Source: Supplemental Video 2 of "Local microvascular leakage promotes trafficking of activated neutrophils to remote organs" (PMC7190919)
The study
The authors use confocal intravital microscopy of the cremaster muscle in living, anaesthetised mice to follow neutrophils at the walls of small venules in 3D over time, alongside plasma protein leakage, under different inflammatory stimuli.

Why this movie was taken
It follows one selected neutrophil at a post-capillary venule during the reperfusion phase of ischaemia-reperfusion injury (40 min of ischaemia, then blood flow restored). The mouse is LysM-EGFP-ki; bright GFP marks neutrophils (green). Endothelial cell junctions are labelled in vivo with a locally injected, non-blocking AF647-anti-CD31 antibody (red). A fluorescent dextran leakage tracer was also injected, but its signal was removed from the video. After a title card come 3D renderings on a white background: views from the luminal (inner) side of the vessel and a cross section. A clock is printed at lower right and a scale bar at lower left; the bar label is hard to read (the related figure uses 5 µm). Frame interval is not stated.

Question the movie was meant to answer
How does the selected neutrophil move relative to the endothelial junctions over time, and on which side of the vessel wall is it at each stage?

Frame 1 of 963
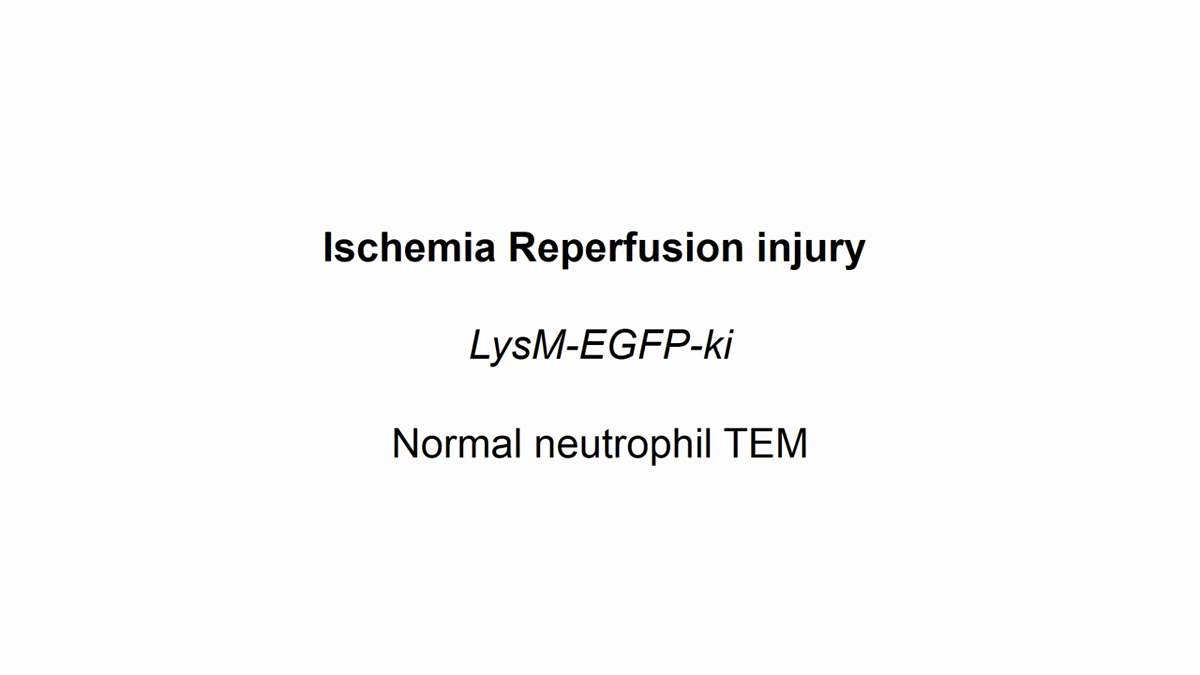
Post-capillary venules are where neutrophils usually leave the blood. Their wall is a thin endothelial sheet, sealed at cell borders by VE-cadherin, CD31 and other junctional proteins, and backed by pericytes and basement membrane. In work on many inflamed tissues, neutrophils roll on selectins, arrest through β2 integrins binding ICAM-1, crawl over the luminal surface, and then squeeze outward, mostly between endothelial cells, in transendothelial migration (TEM). The junction opens briefly around the cell and reseals behind it.

Here the stimulus is sterile: 40 minutes without flow, then reperfusion. Returning oxygen is known to drive oxidant stress, endothelial activation and chemoattractant release, and venules often become leaky to plasma protein, which can disturb the chemical gradients that guide neutrophils. GFP will report the neutrophil's body and anti-CD31 the endothelial borders, so the cell can be placed on the luminal side, within a junction, or outside. The dextran signal is removed, so leakage itself cannot be judged.

No cell is visible yet; the opening card only names the injury, the mouse line and "Normal neutrophil TEM". That is the authors' classification, implying a crossing completed in the luminal-to-abluminal direction, which the coming frames must show.

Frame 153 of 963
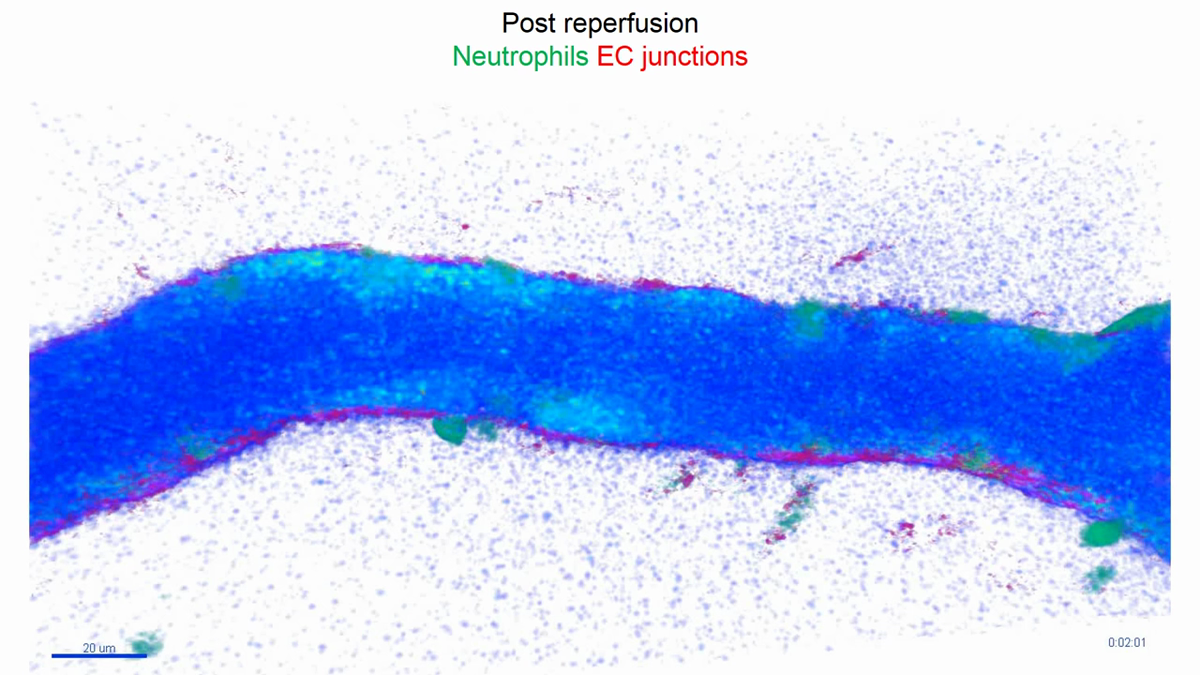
The reperfused venule already holds neutrophils at several stages of recruitment, so its endothelium is evidently activated. The anti-CD31 signal outlines both walls of a vessel roughly 31–36 µm wide, a typical post-capillary size. GFP-bright neutrophils line these walls. Some patches lie inside the CD31 boundary, probably cells held on the luminal surface by integrin–ICAM-1 bonds, while a few compact bodies bulge on the tissue side or lie free beyond it. Those outer cells have probably crossed earlier, although no crossing has been seen, and some could be resident LysM-positive myeloid cells.

An unlabelled signal fills the lumen here, probably the dextran plasma tracer, so it is not absent from every view. It drops sharply at the endothelium to sparse speckle outside. The movie's legend says the tracer was injected 2 minutes after acquisition began, and the clock reads 0:02:01, so the clock probably counts from the start of acquisition and the tracer has only just filled the plasma. It has had almost no time to escape, so this sharp edge does not show a tight wall. The selected neutrophil is not yet singled out.

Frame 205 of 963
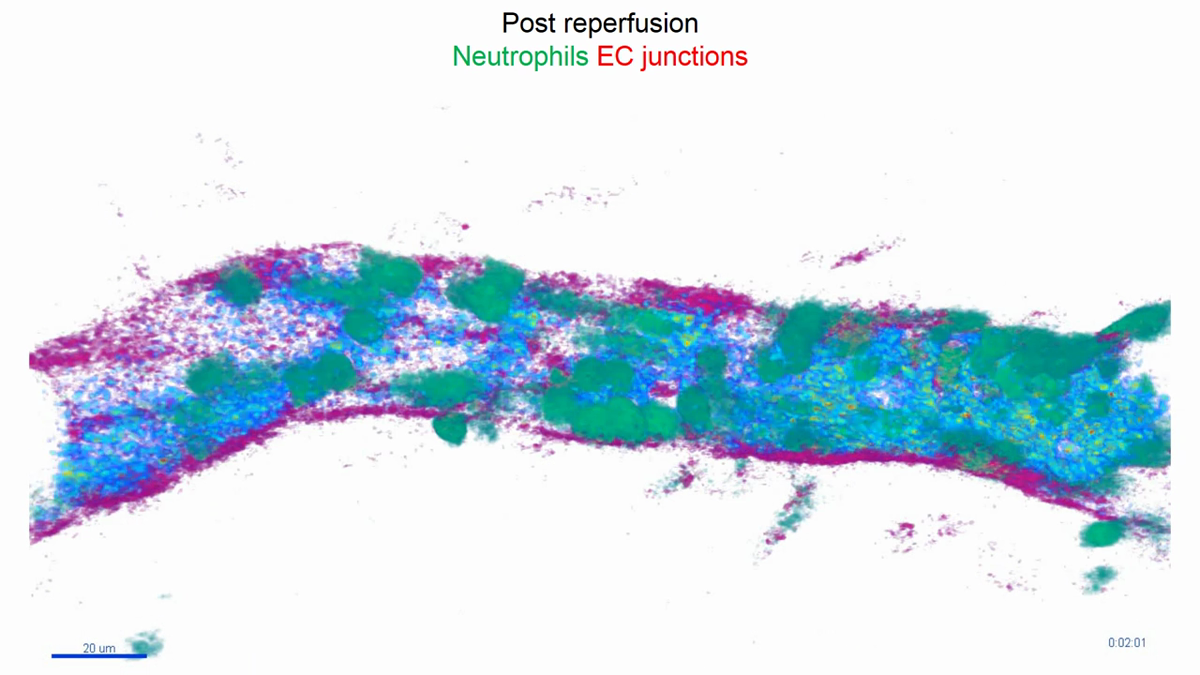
The reperfused venule has captured far more neutrophils than the earlier view suggested. No biological time has passed, since the clock still reads 0:02:01; the luminal signal, probably dextran, is being removed from the display, exposing cells it had covered. Some twenty or more GFP-bright bodies, roughly 8–12 µm across and partly merged into clusters, now appear within the CD31-bounded vessel, while only a few lie outside, in the same places as before.

Cells carried by flow would probably smear or vanish during a confocal scan, so these compact bodies are likely arrested or crawling on integrins. Adhesion therefore seems to exceed completed emigration at this moment, consistent with the junctional crossing step being slower than capture. The clustering may reflect local patches of ICAM-1 or chemoattractant, which are not labelled here. In this projection, cells overlying the vessel could still be luminal or abluminal, so the cross section is needed to place them.

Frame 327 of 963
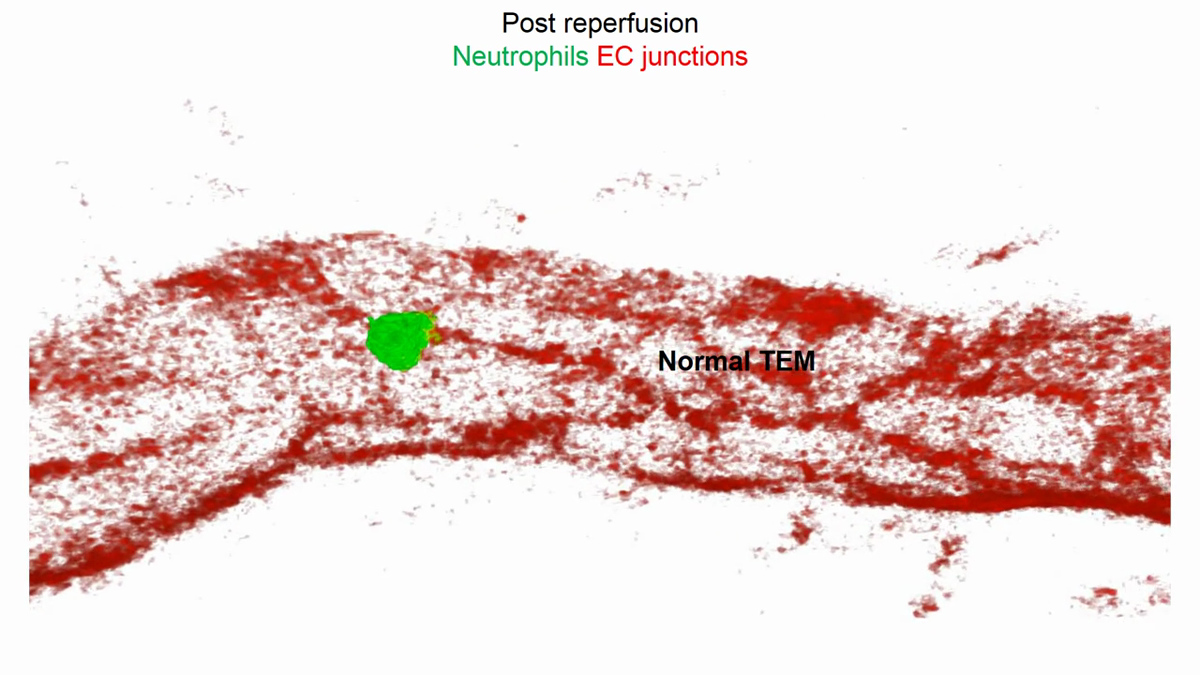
The selected neutrophil sits at or very near an endothelial border, where a paracellular crossing could begin. The other neutrophils have not left: the authors faded them from the display, and no biological change is evident. The remaining cell, still in the same place along the wall, is compact and roughly 10–12 µm across. A CD31-rich border leads up to one edge, where a slight projection shows mixed GFP and CD31 signal. This may be the neutrophil probing or engaging the junction, but overlap in projection would look similar. Its side of the wall therefore remains undecided.

With the crowd hidden, CD31 traces long borders running mostly along the vessel, joined by cross-links around paler cell bodies. This fits endothelial cells elongated along the flow axis, and such borders are where neutrophils most often cross in other inflamed venules. The patchy label cannot distinguish true gaps from weak staining. "Normal TEM" names the expected outcome, which is not yet shown.

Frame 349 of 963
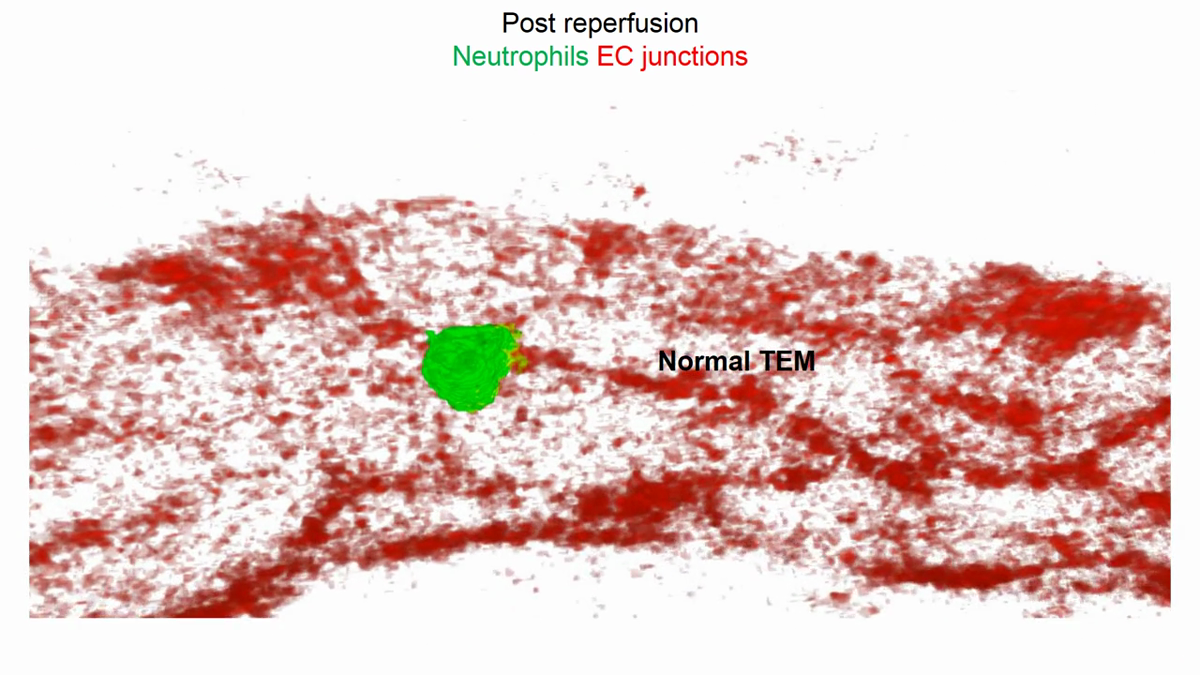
The neutrophil has not visibly moved or changed shape. The venule and cell enlarge together as the view closes in, so the growth is magnification, not spreading or swelling, and probably no biological time passes.

The closer view does strengthen the case that this neutrophil sits at an endothelial border. CD31-rich segments approach it from opposite sides, roughly in line, as if the cell lies over or within one continuous junction. A fainter, broken CD31 streak also seems to run from its far edge toward the neighbouring border. If real, this would make the site a corner where three endothelial cells meet, a location neutrophils often favour in other inflamed venules, but the speckled label makes this tentative.

The mixed GFP and CD31 signal stays at the same edge, compatible with contact or overlap. The neutrophil's body hides the junction beneath it, so neither an open pore nor the side of the wall can be determined.

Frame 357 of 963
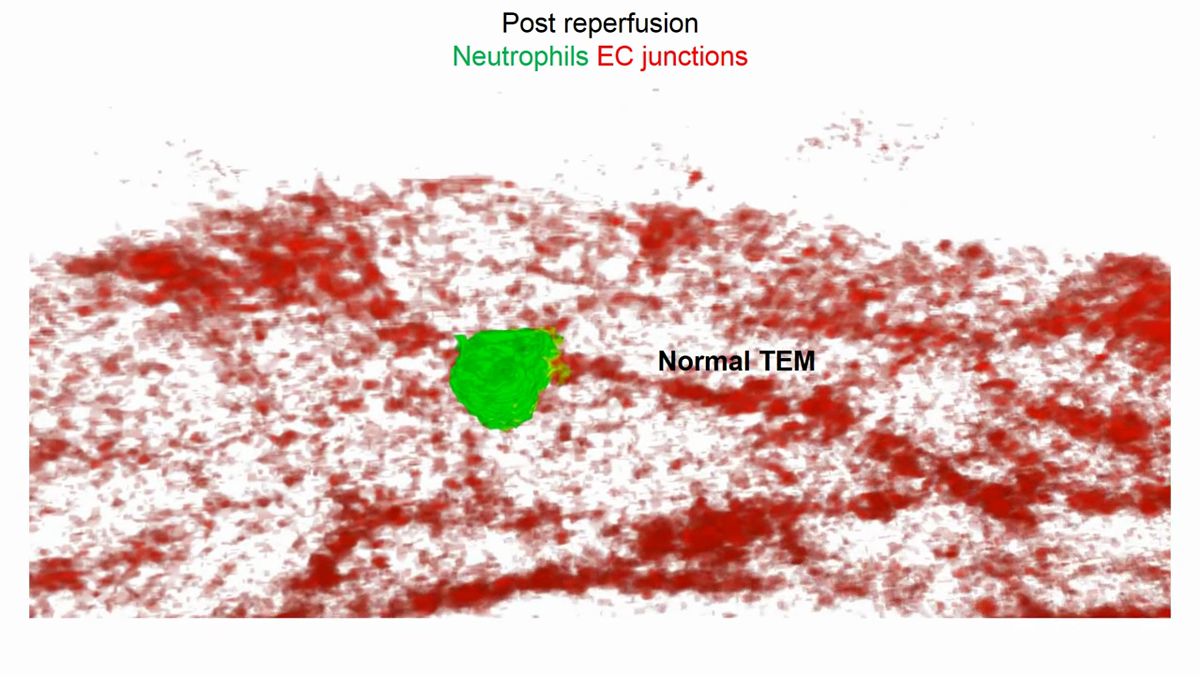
The neutrophil has neither crawled nor crossed. Its outline, its small corner projection and its mixed GFP–CD31 edge all keep the same relation to the surrounding borders while everything enlarges together, so this is still magnification, probably of the same time point. The faint streak suggesting a three-cell corner also persists, but re-viewing the same volume is not independent evidence for it.

The closer view refines how the cell sits. The two CD31 segments meet its upper part, one near the corner projection and the other at the mixed-signal edge, while most of the rounded body lies to one side of the line joining them. The neutrophil may therefore rest mainly against one endothelial cell, with only an edge engaging the border, as expected before a paracellular crossing. A cell that had already crossed and lay beneath the wall could look similar, so its side remains undecided.

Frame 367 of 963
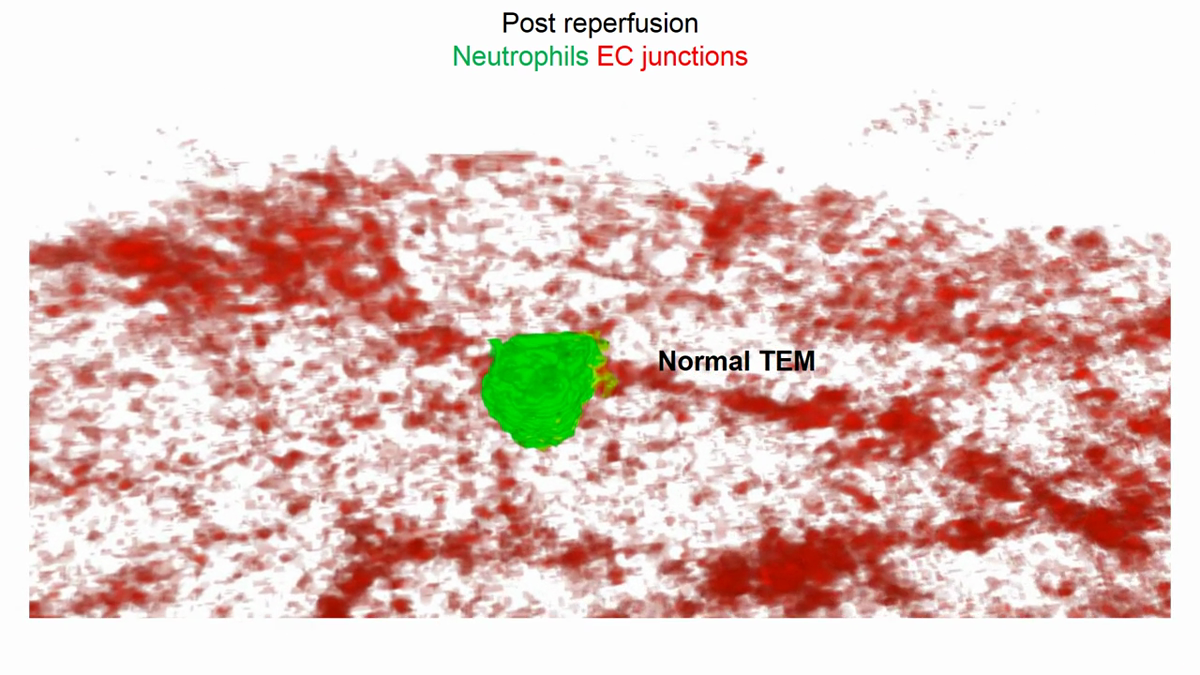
The neutrophil shows no crawling, shape change or progress through the wall. Its rounded body, small corner projection and place between the two CD31-rich border segments all keep the same relation while cell and endothelium enlarge together, so this is still the approach to one held volume, probably with no biological time passing.

The closer view does show how unevenly the two labels meet. CD31 signal does not veil most of the GFP-bright body, and they mix mainly in a ragged fringe where one border segment reaches the cell. If the view is from the lumen, as some are in this movie, this would fit a neutrophil lying mostly on the luminal surface with only that edge at or entering the junction. The viewing side is not marked here, and the solid rendering of the cell could hide CD31 signal, so this is only a lean toward the luminal side; a cross section is needed to settle it.

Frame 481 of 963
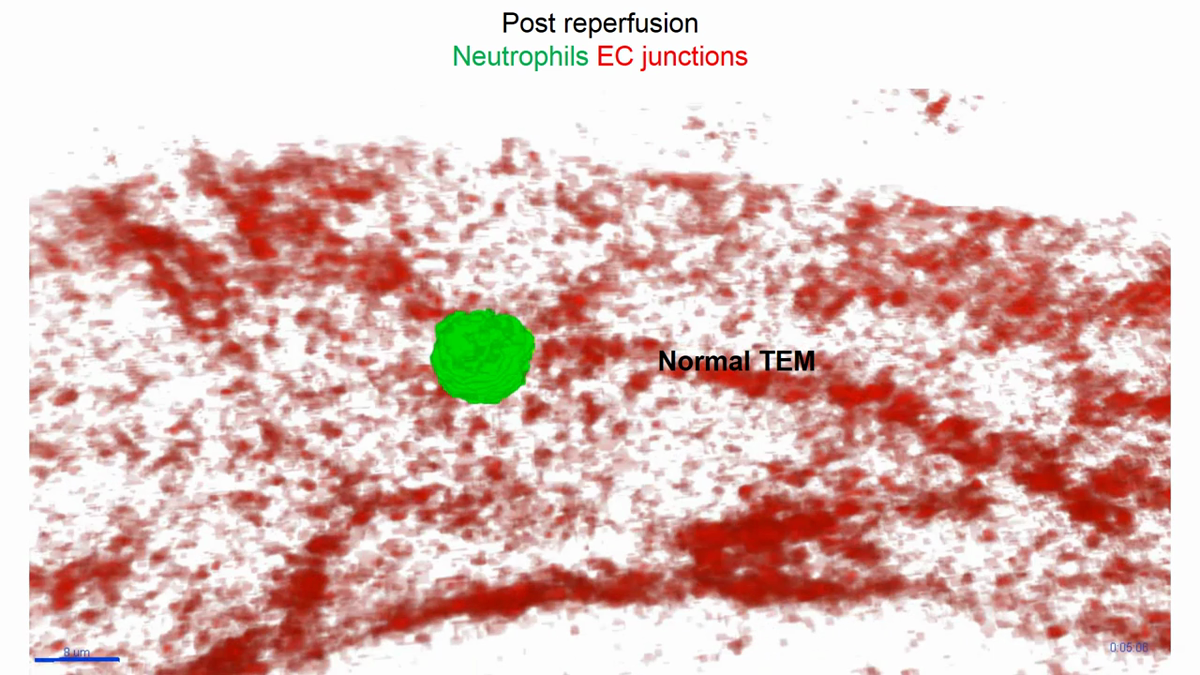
The neutrophil is now actively reshaping at the endothelial border, in the first clear biological change since the view closed in. After the held volume it narrows and lengthens across the border at 0:03:07, is already compact by 0:04:07, and is round at 0:05:08, about three minutes after the first clock reading. New volumes come roughly once a minute, so faster shape changes would be missed. Such quick remodelling fits actin turnover and myosin contraction as a neutrophil probes a junction.

Its corner projection and mixed GFP–CD31 fringe have gone, so that edge was probably a transient contact rather than a committed entry. The cell still sits at the end of the same CD31-rich border; its modest displacement along the vessel is hard to separate from movement of the venule or view.

If this is one of the movie's luminal views, the cell is probably still on the lumen side: CD31 signal mixes with only about 4% of its surface, as in luminal neutrophils in the paper's companion reverse-TEM movie. The rounded cell also covers less area, falling from about 94 to 72 µm². Part of it may have extended into the wall beneath, or it may simply have rounded up. No CD31 pore is visible around it, so there is no sign yet of crossing.

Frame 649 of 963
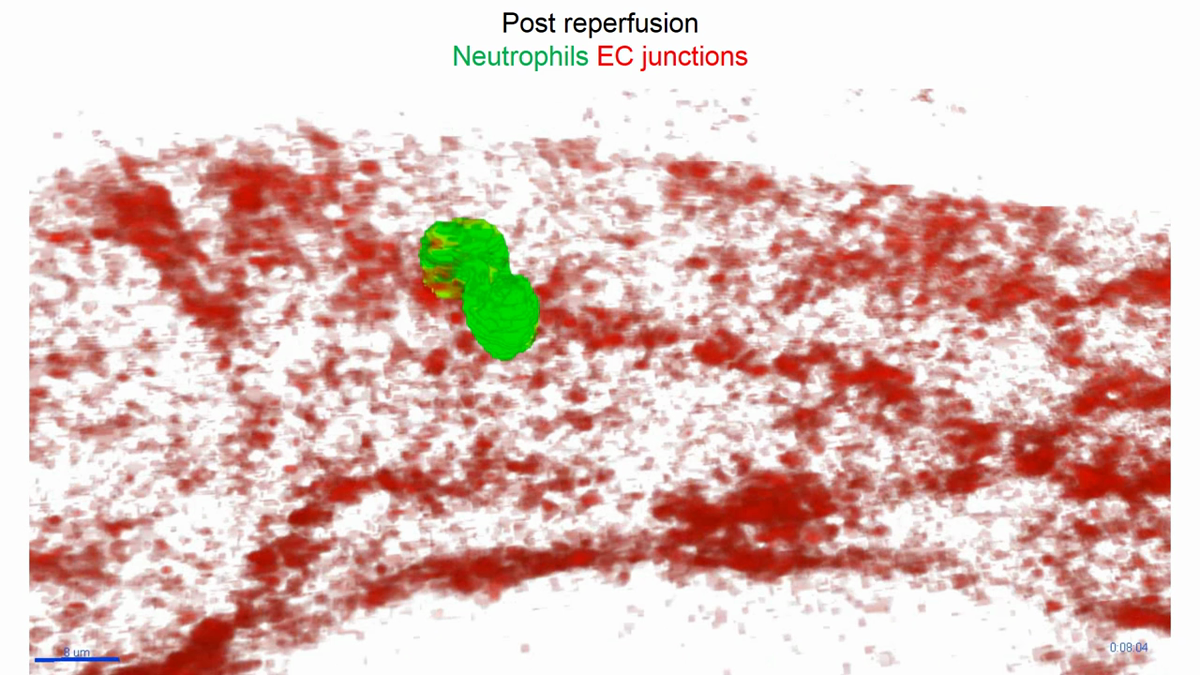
The neutrophil is now passing through the endothelial wall, caught midway. After rounding up, it pushes a small lobe past the junction, first seen at 0:06:06. By 0:08:04 it is a dumbbell with a narrowed waist, the lobe now slightly larger than the shrinking body, which holds a little under half of the visible area. CD31 signal mixes over about a quarter of the lobe but hardly any of the original body. In a luminal view, that places the lobe beneath the endothelium and the body in the lumen, so the cell is moving outward, the "normal" direction.

At 0:07:01 the authors hide the neutrophil, exposing a CD31-poor gap they call the entry pore. It is about 4 by 2.7 µm, lies where CD31-rich border segments converge, and sits under the upper part of the luminal body, just beside the waist. Equally large gaps in the speckled label occur elsewhere, so its position beneath the cell is what identifies it. In cultured endothelium, pores around crossing neutrophils average about 4 by 6 µm and are confined by endothelial actin and myosin (PMC4737874). Endothelial cells have probably moved junctional proteins aside here too, while the neutrophil drives its own front and rear; none of this machinery is labelled. The earlier rounding therefore looks like a pause before entry. Resealing is not yet shown.

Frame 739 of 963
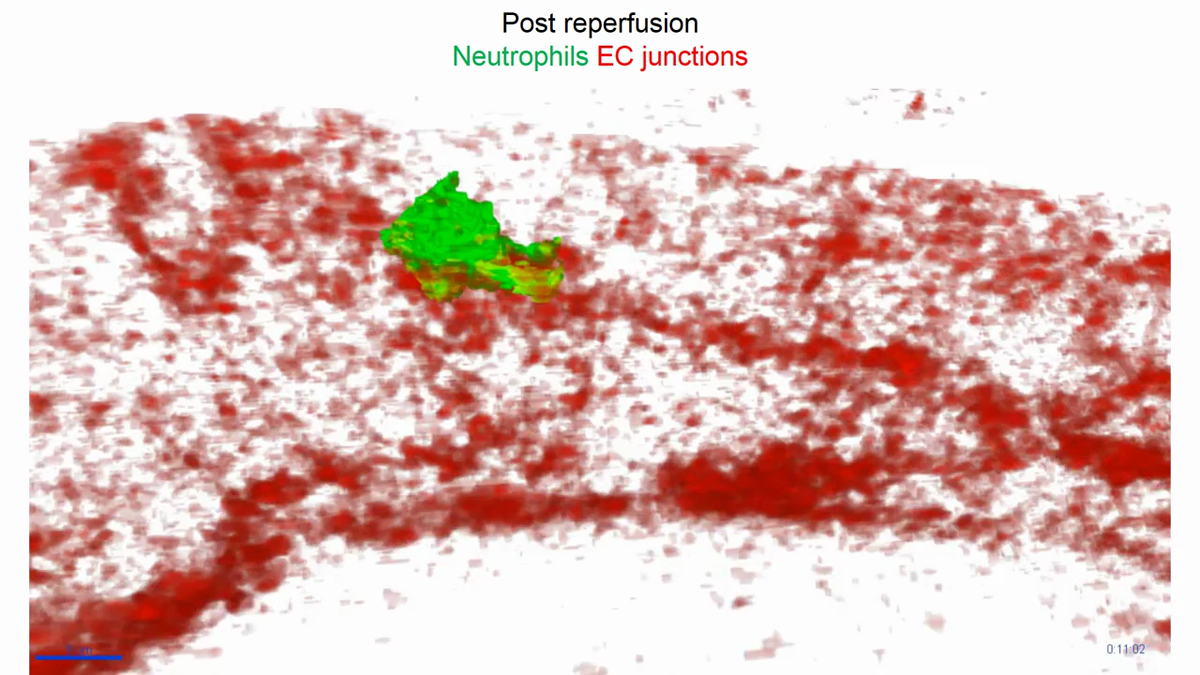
The neutrophil appears to be finishing its outward crossing, moving its contents through the narrow junction into the part beyond it. The unveiled luminal body shrinks from a little under half of the visible cell at 0:08:04 to a small oval of about 13% by 0:09:01, while the CD31-veiled lobe enlarges. The oval then stays about the same size, near 15%, at 0:10:03 and is gone by 0:11:02. Bulk transfer is therefore fast and release of the rear slower. Slow rear detachment is known in other venules, where integrin bonds must let go and myosin contracts the tail.

The neutrophil now spreads into an angular, pointed shape about 18 µm long, with a thin CD31-mixed extension along the border. This is probably a trailing tail at the junction, with the front spreading between endothelium and pericytes. CD31 signal now mixes with roughly 40% of the cell, up from about 4% before entry. Much of the main body is still free of it, probably because it lies beneath a CD31-poor endothelial surface. A return toward the lumen is unlikely: in the paper's companion reverse-TEM movie, a returning neutrophil rounds up and loses nearly all its CD31 veil, and this one does neither. From first lobe to loss of the luminal remnant takes about five minutes, close to the 6 minutes reported for neutrophil TEM in TNF-stimulated cremaster venules (PMC6303217). The cell covers the pore region, so resealing cannot yet be judged.

